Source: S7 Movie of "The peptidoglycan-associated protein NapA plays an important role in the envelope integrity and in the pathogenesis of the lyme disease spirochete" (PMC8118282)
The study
The authors study NapA, a protein of the Lyme disease spirochete, and its relation to the cell-wall peptidoglycan. One part tests how human neutrophil-like cells respond to peptidoglycan preparations from wild-type and napA mutant bacteria in a microfluidic chemotaxis chip.

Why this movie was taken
It is the negative control of that assay. Human HL-60 cells, differentiated with DMSO into a neutrophil-like state (dHL-60), were loaded in the central chamber. Migration ladders (channels 10 µm wide and 10 µm tall) connect it to a reservoir on each side. Both reservoirs hold complete culture medium (labelled Media, left and right); no bacterial material or chemoattractant was added. Blue is Hoechst, marking the cells' nuclei, over a grey transmitted-light image. Cells were kept at 37°C, 5% CO2. Methods give one image every 2 min for 5 h, matching the 151 frames. No clock is printed. The bar's value is not stated for the movie; a similar figure panel gives 500 µm.

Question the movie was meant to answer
How do the cells move over time, and where do they go, when both reservoirs hold only medium?

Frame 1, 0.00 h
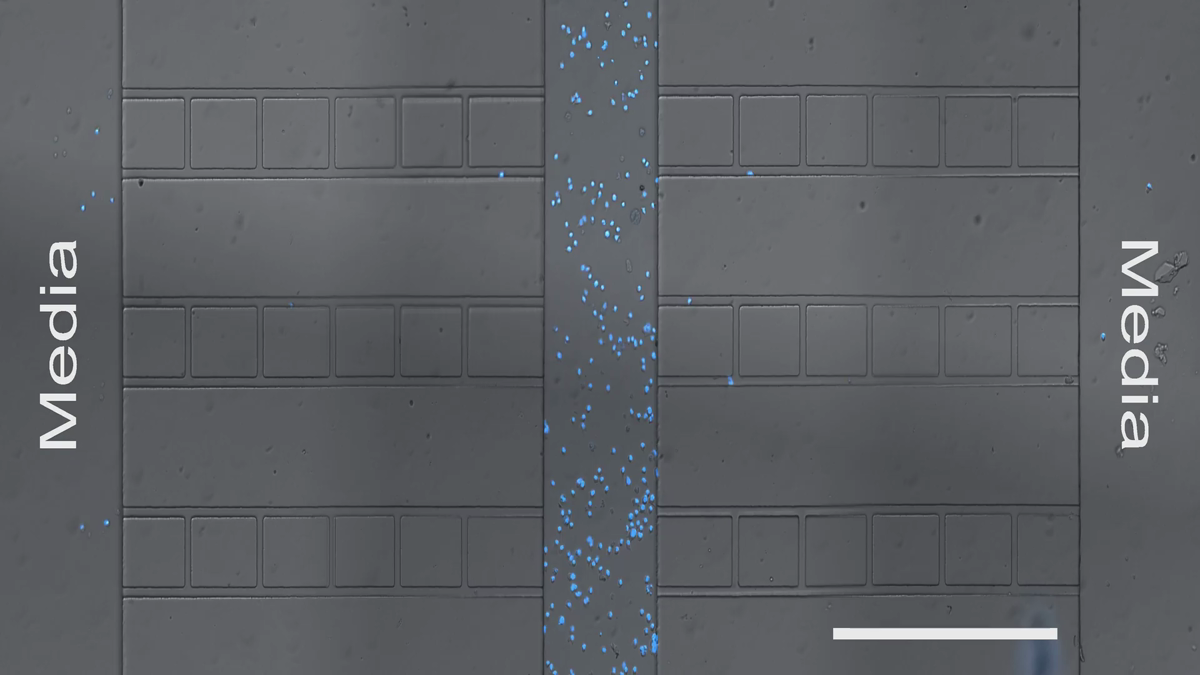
The cells are human HL-60 promyelocytes pushed by DMSO toward a neutrophil-like state. Cells of this kind are known to crawl by extending an actin-rich front driven by Rac and PI3K signalling while RhoA and myosin II contract the rear. Chemoattractants acting through G-protein-coupled receptors bias where the front forms; without a gradient, polarity can still arise spontaneously, giving random migration. The ladders' 10 µm channels confine cells that enter, and their cross-links offer turns, so a guided cell and a wandering one should travel differently. With medium in both reservoirs, this control asks how much movement and escape the cells produce without added bacterial peptidoglycan.

At the start, nearly the whole population is still in the central chamber, where a couple of hundred Hoechst-labelled nuclei lie mostly as separate cells. They are unevenly spread, denser toward one end and along parts of the right-hand wall, which probably reflects loading and settling rather than attraction. A few nuclei already occupy ladders on both sides, and several lie in the reservoirs. Loading flow or migration before imaging could have put them there, so they form the baseline for later counts. One frame cannot show which cells are motile, and Hoechst marks nuclei, not the leading edge.

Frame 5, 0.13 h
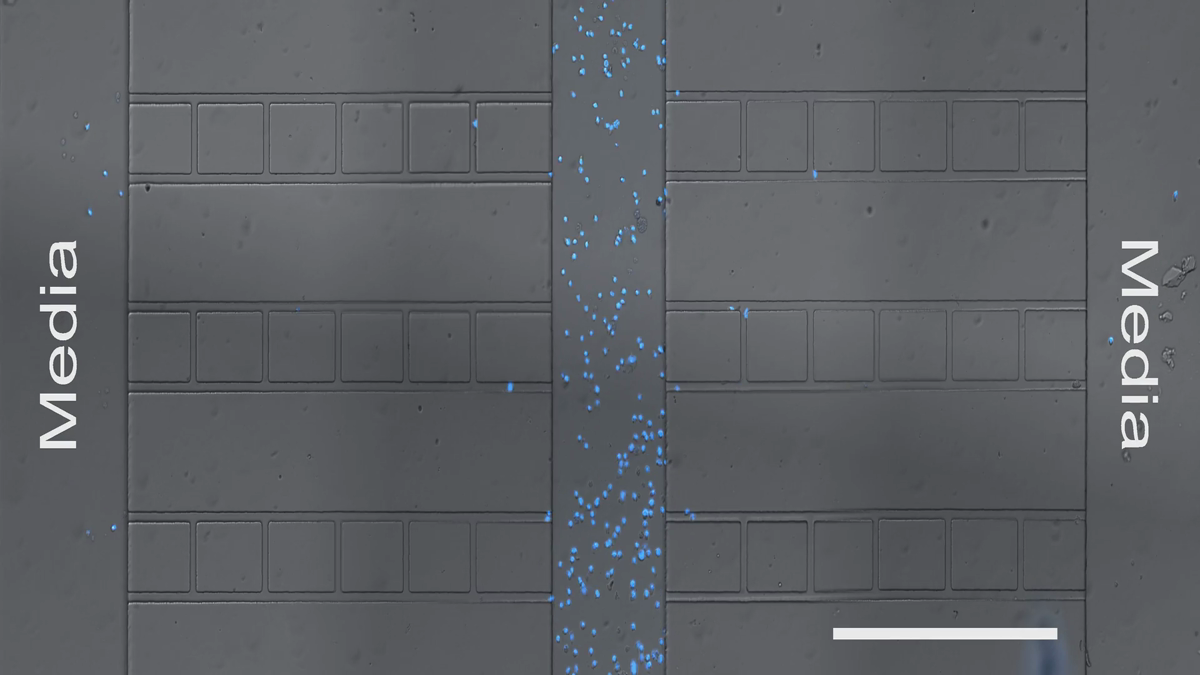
The dHL-60 cells are already motile with only medium on either side. The clearest case is a cell on the right at the first cross-link of the middle ladder. Its elongated nucleus enters the link and crosses to the opposite rail by 0.13 h, roughly 20 µm/min if the bar is 500 µm. On the left, a cell in the upper ladder turns into a link, while another, first at the chamber wall, enters the middle ladder. Other cells advance outward on the right, and new nuclei appear at ladder mouths on both sides.

Outward movement on both sides and turns into links argue against a single one-way flow and fit active crawling. Spontaneous Rac-driven polarity is a likely basis, with confinement helping to keep the front pointed along the channel. In the chamber, many nuclei also shift together along its length, so slow flow probably adds to their displacement. A ladder nucleus and some reservoir nuclei barely move, so motility is uneven.

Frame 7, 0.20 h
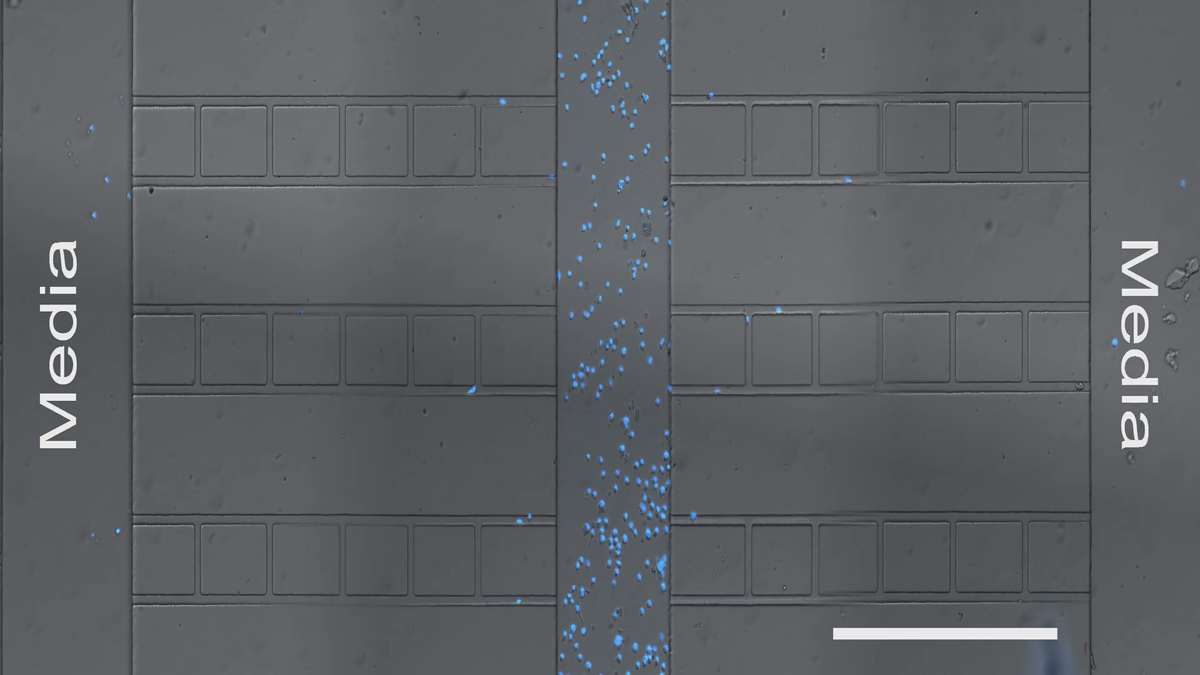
The dHL-60 cells keep exploring the ladders, with choices that look individual. On the left, the cell that had turned into the upper ladder's link leaves it and heads back toward the chamber. On the right, the cell that crossed the middle ladder's link continues outward, while the one behind it, by the simplest matching, turns into that link. Spontaneous front formation would explain such different choices at one junction, though local cues cannot be excluded.

Most other ladder cells advance outward, on both sides, at about 15-25 µm/min if the bar is 500 µm. This may reflect confinement, since a cell entering at the mouth holds its direction until it meets a branch or repolarizes. Reservoir cells and one left-ladder nucleus barely move, and no new cell reaches a reservoir.

Many chamber nuclei still shift together along its length, while a clump by the right wall lags. This supports flow plus uneven adhesion or slower flow at the wall, so chamber displacement is a poor measure of crawling.

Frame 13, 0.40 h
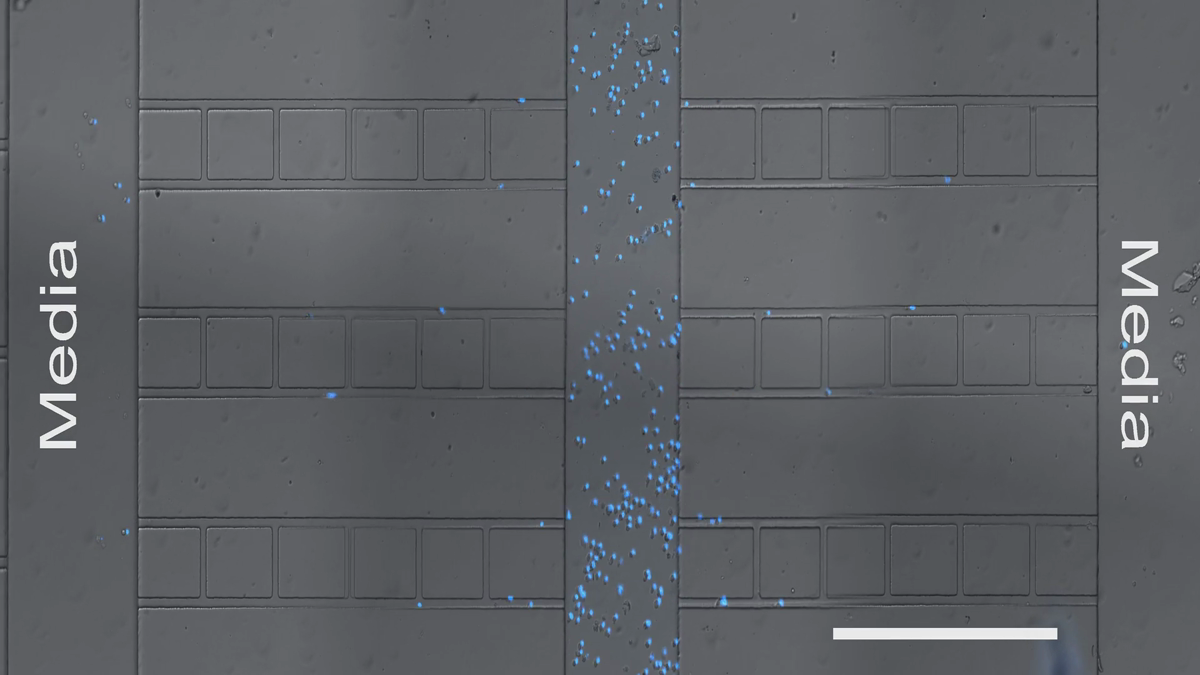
The dHL-60 cells now separate into persistent crawlers and cells that stall or reverse, which is expected of spontaneous polarity without a guiding gradient. On the right, the cell in the middle ladder's link gets about halfway, backs up and rejoins its original rail. It probably dismantled one Rac-driven front and built another at the opposite end. Another right-hand cell, in the upper ladder, returns to the chamber mouth. In the lower left ladder, one of two neighbours crosses a link and then heads chamberward, while the other stays near the mouth.

Cells already holding a direction keep it on both sides, covering about 17-27 µm/min (500 µm bar). The fastest, in the left middle ladder, passes several links without turning. Several cells in the lower right ladder bunch near the entrance, so entry alone does not ensure onward travel.

No clear new arrival appears in the reservoirs. From about 0.27 h the chamber nuclei move together toward the sparser end, in both halves of the chamber and at roughly 7-13 µm/min in most steps. Such a shared, one-way shift points to slow flow rather than crawling, while the ladder cells still go both ways.

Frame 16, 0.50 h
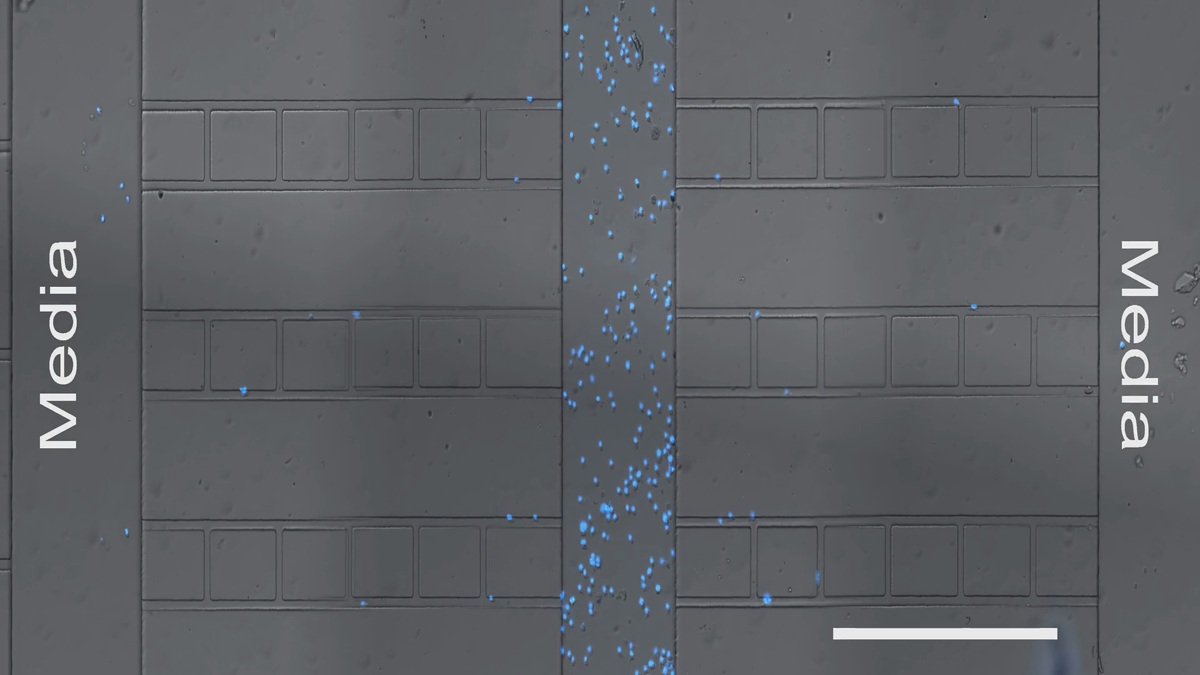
The dHL-60 cells still explore without a shared direction, and their encounters become informative. In the left lower ladder, neighbours on each rail draw level and separate. On the lower rail one continues outward while the other returns to the mouth; on the upper rail both remain inside. They may have passed each other or repolarized on contact; nuclei alone cannot distinguish these.

Cells with a stable front remain fast, with two in the left middle ladder covering about 30 µm/min (500 µm bar). A cell in the right upper ladder crosses an entire link at similar speed but gains little outward distance, while one in the right middle ladder crawls chamberward. Such detours and reversals fit unguided polarity.

In the chamber, dense patches loosen and a few compact nuclear clusters form nearer the left wall. Chance collisions and adhesion could explain them; local attraction through leukotriene B4, known in neutrophil swarming, is only a possibility. No clear new cell reaches a reservoir.

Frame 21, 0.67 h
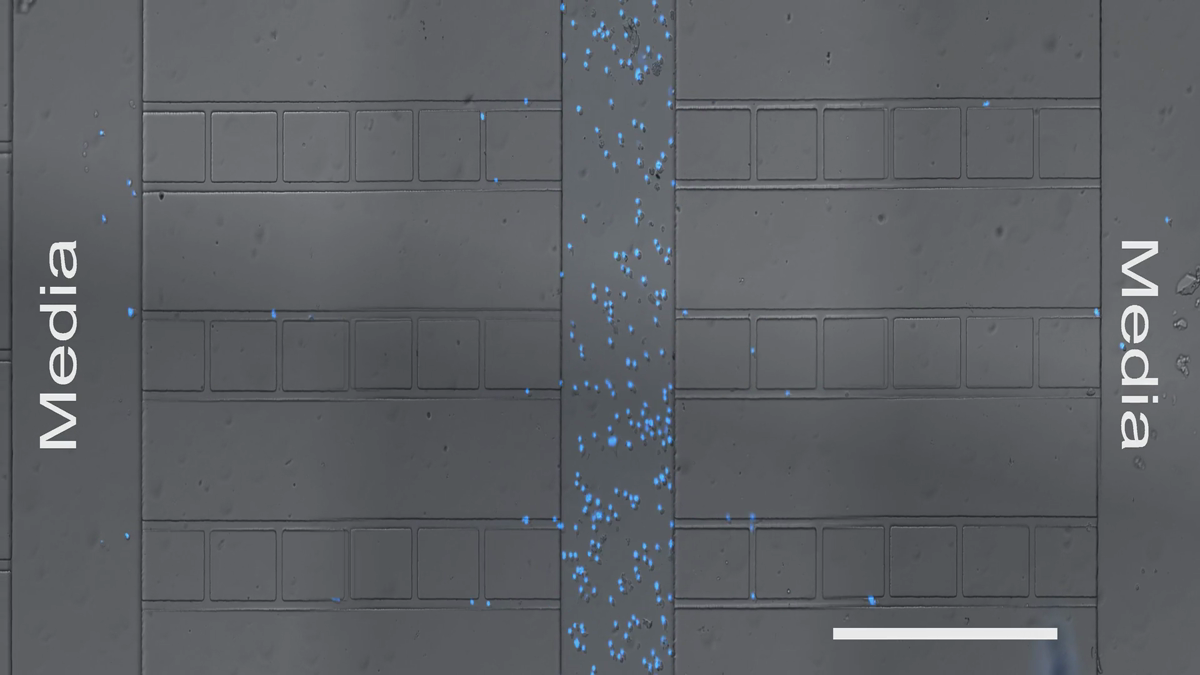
Unguided dHL-60 migration now carries cells all the way out. On the left, the middle ladder's leader crosses a link and emerges into the reservoir, its path averaging about 40 µm/min (500 µm bar). On the right, a cell reaches its ladder's outer end at about 28 µm/min. Escape thus occurs on both sides without added chemoattractant, as persistent spontaneous polarity allows. The left leader's follower reverses, and a right upper-ladder cell turns chamberward, then outward again.

Several direction changes now follow encounters. In the right middle ladder, two cells enter one link from opposite ends; one backs out, then the other retreats. In the lower right ladder, an outward cell meets an oncoming one, and both end nearer the chamber. In the lower left, a newcomer catches a slow cell and stalls. Contact may collapse a Rac-driven front; hydraulic resistance, known to bias confined HL-60 cells, is another possibility.

One nucleus enters view in the right reservoir from beyond the field, so it is no ladder arrival.

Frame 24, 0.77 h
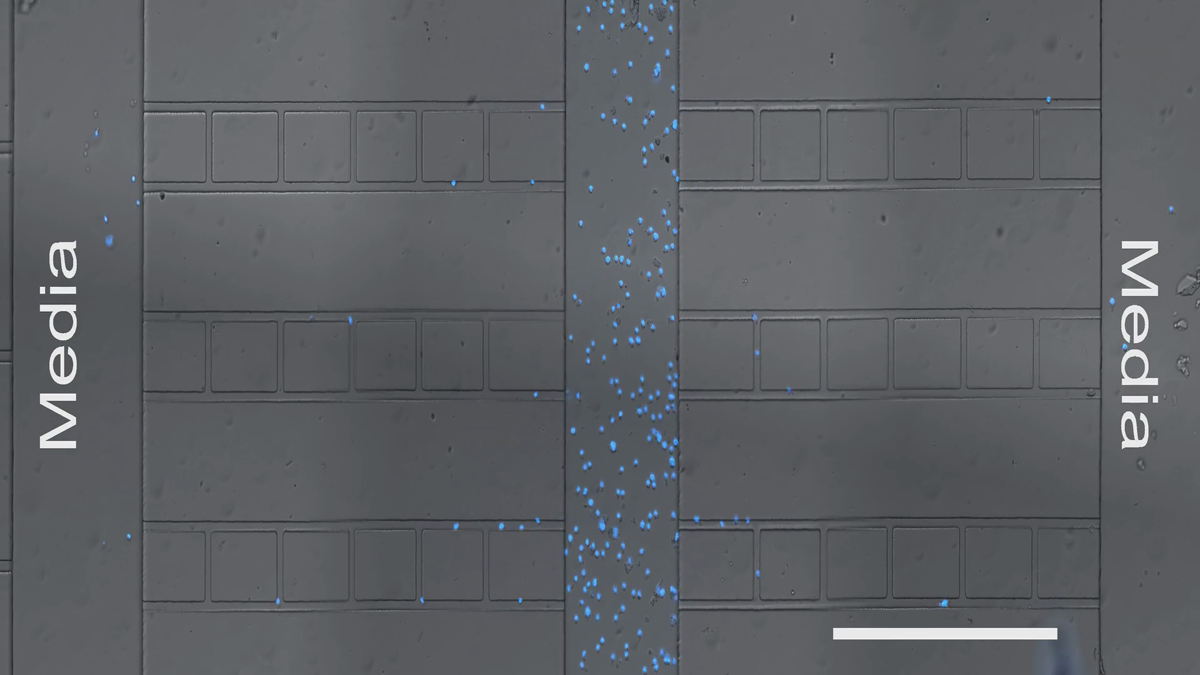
The dHL-60 cells still polarize without a guide, but company inside a ladder increasingly shapes their paths. In the right middle ladder, a cell approaching a junction through its link turns back as another nears along the rail. Their nuclei are still roughly 100 µm apart at the turn, so direct contact is unlikely; pressure through the confined fluid or spontaneous front loss would fit better. Another cell below goes outward, then reverses with no close neighbour, which favours spontaneous repolarization there.

In the left lower ladder, the stalled neighbours separate, one moving outward and the other toward the mouth. A train of four advances along its upper rail, its leader at about 26 µm/min (500 µm bar). Four cells in the matching right-hand rail instead remain queued near the first link, so crowding does not have one fixed effect.

The right middle leader emerges into the reservoir and soon slows. By the simplest matching, the left escapee keeps travelling at about 28 µm/min, so its polarity probably outlasts confinement.

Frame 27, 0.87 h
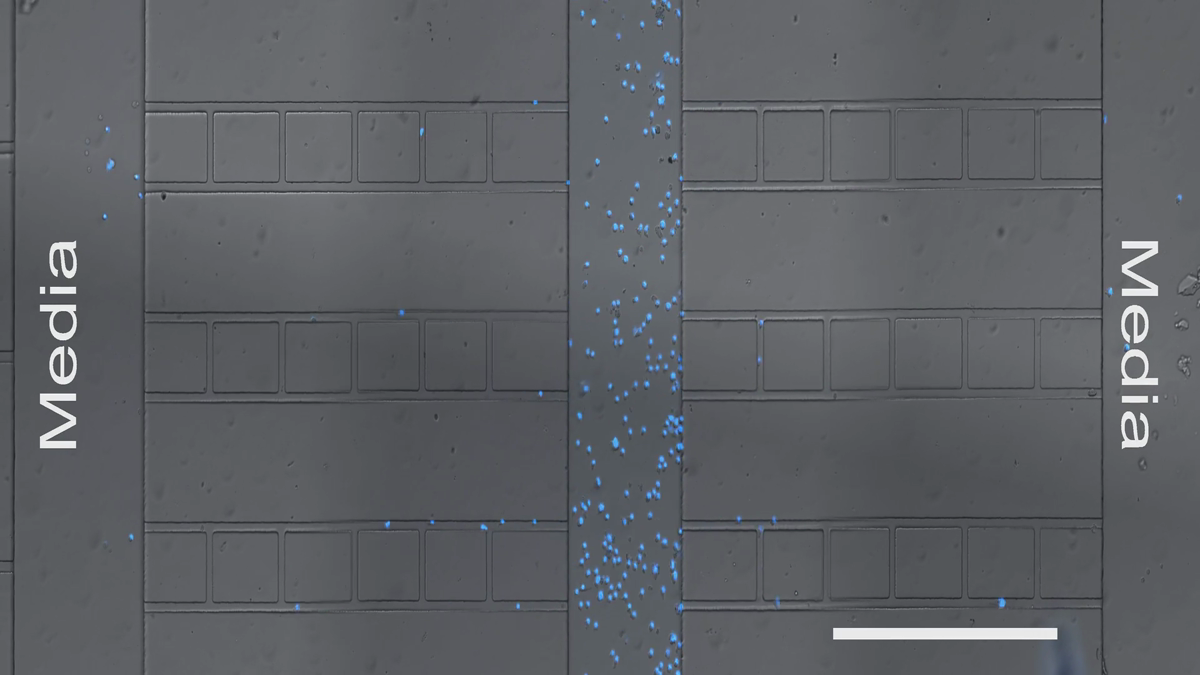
The dHL-60 cells keep choosing directions individually, and another escapes into medium. In the right upper ladder, a cell travels the last stretch at about 28 µm/min (500 µm bar) and emerges into the reservoir. Meanwhile, cells in both middle ladders head back toward the chamber, and one of the left-hand cells reverses outward again near the mouth, as expected of unguided polarity.

Links also redistribute crowded cells. The right lower queue loosens: one cell passes the first junction, another sits at the link's opening, and a cell already in that link reaches the opposite rail. In the left lower ladder, the leader keeps about 25 µm/min, while a cell crosses from the other rail and joins behind it. A train member enters a link and apparently returns.

In the right middle ladder, two cells now climb the same link in sequence as the rail cell above withdraws. Pressure coupling could contribute, but so could independent repolarization.

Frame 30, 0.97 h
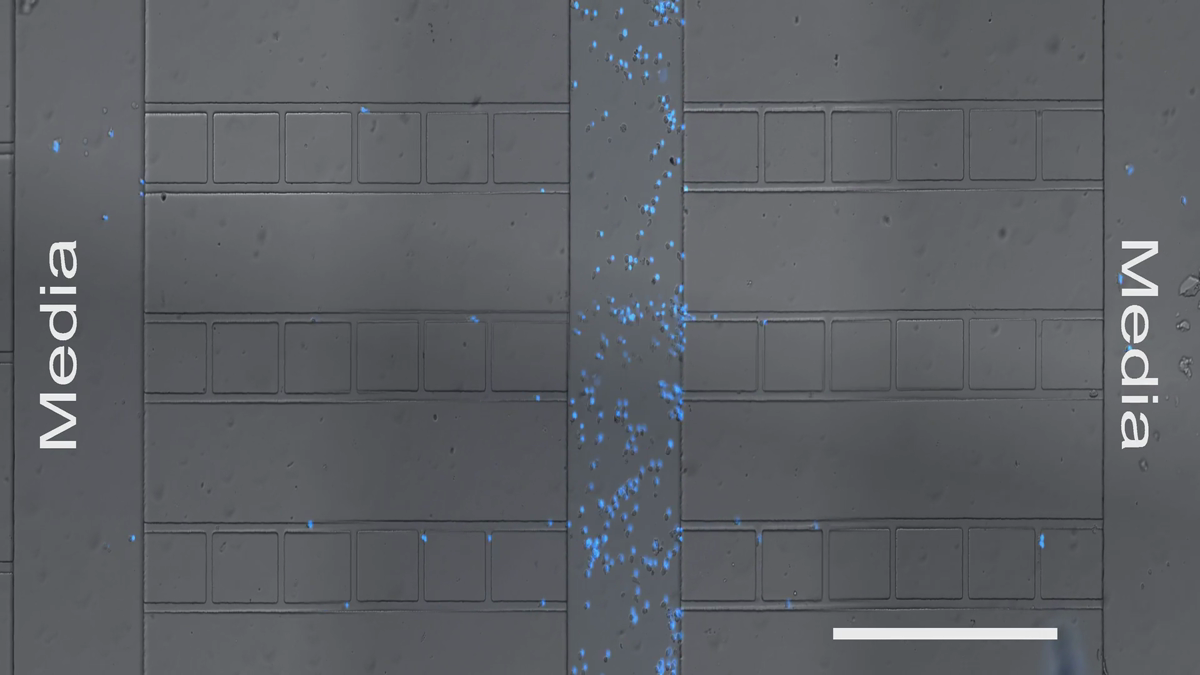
The dHL-60 cells keep making independent turns without a guide, and the train in the left lower ladder breaks up. Its leader holds about 28 µm/min (500 µm bar), while two cells behind it nearly meet, draw apart and enter neighbouring links. The last two head chamberward, one reaching the mouth. Front loss on encounter would fit the middle pair, but nuclei cannot rule out passing.

The right middle pair leaves its link with different choices: one cell turns chamberward, the other stays near the junction. In the right lower ladder, the foremost cell takes the last link and crosses most of it instead of escaping. The left middle cell continues chamberward at roughly 25 µm/min, so inward runs can be as persistent as outward ones.

Chamber nuclei, which had been drifting together toward the sparser end, abruptly regroup into bands and clumps, blurred and offset from their bodies, unlike most ladder nuclei. A sudden change in the flow fits this better than swarming, since so many cells rearrange within minutes.

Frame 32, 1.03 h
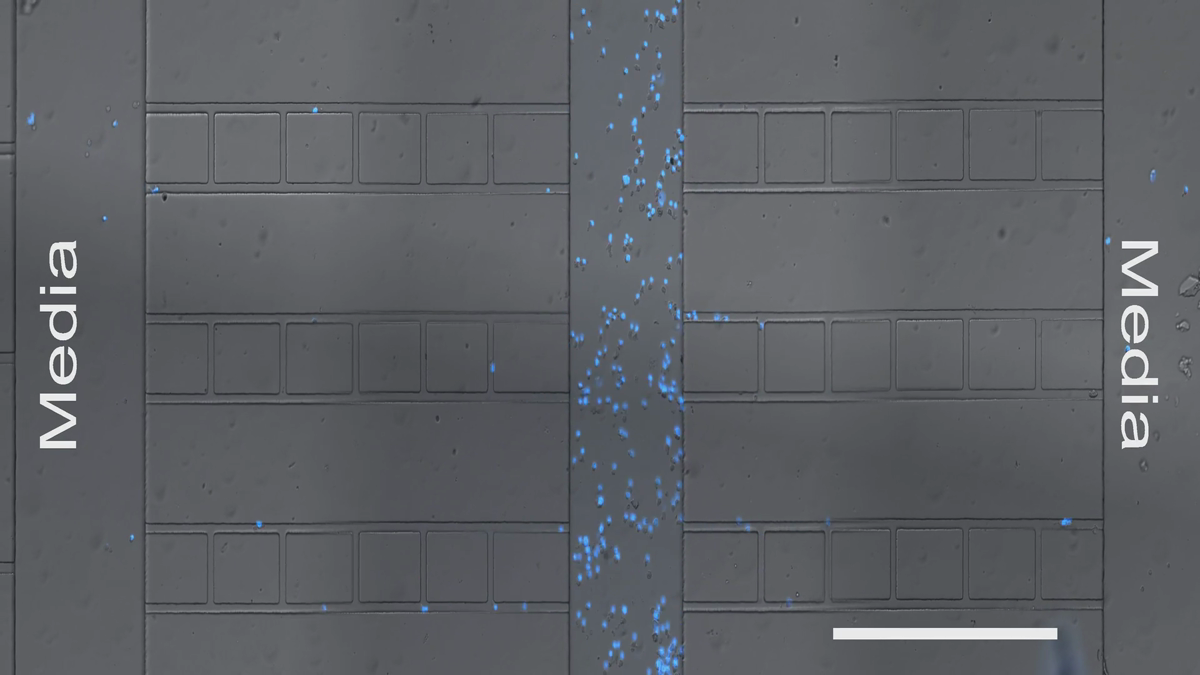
The dHL-60 cells now travel both ways between chamber and reservoirs, as expected without a source to guide them. At the outer end of the left upper ladder, at least one nucleus from the reservoir wall moves just inside the channel, so escape need not be final.

In the left lower ladder, the two cells in neighbouring links cross to the opposite rail at about 40 µm/min (500 µm bar), while the leader continues outward at 29. Their completed crossings suggest that fronts survived the turn. The left middle cell turns from its chamberward run into a link.

On the right, the foremost lower-ladder cell leaves the last link and heads outward, while one near the entrance backs out of its link to join a neighbour. Nuclei clustered at the middle ladder's mouth enter. Chamber flow may have delivered them there, since chamber nuclei still rearrange too widely for crawling to be separated from drift, but advance inside probably needs crawling.

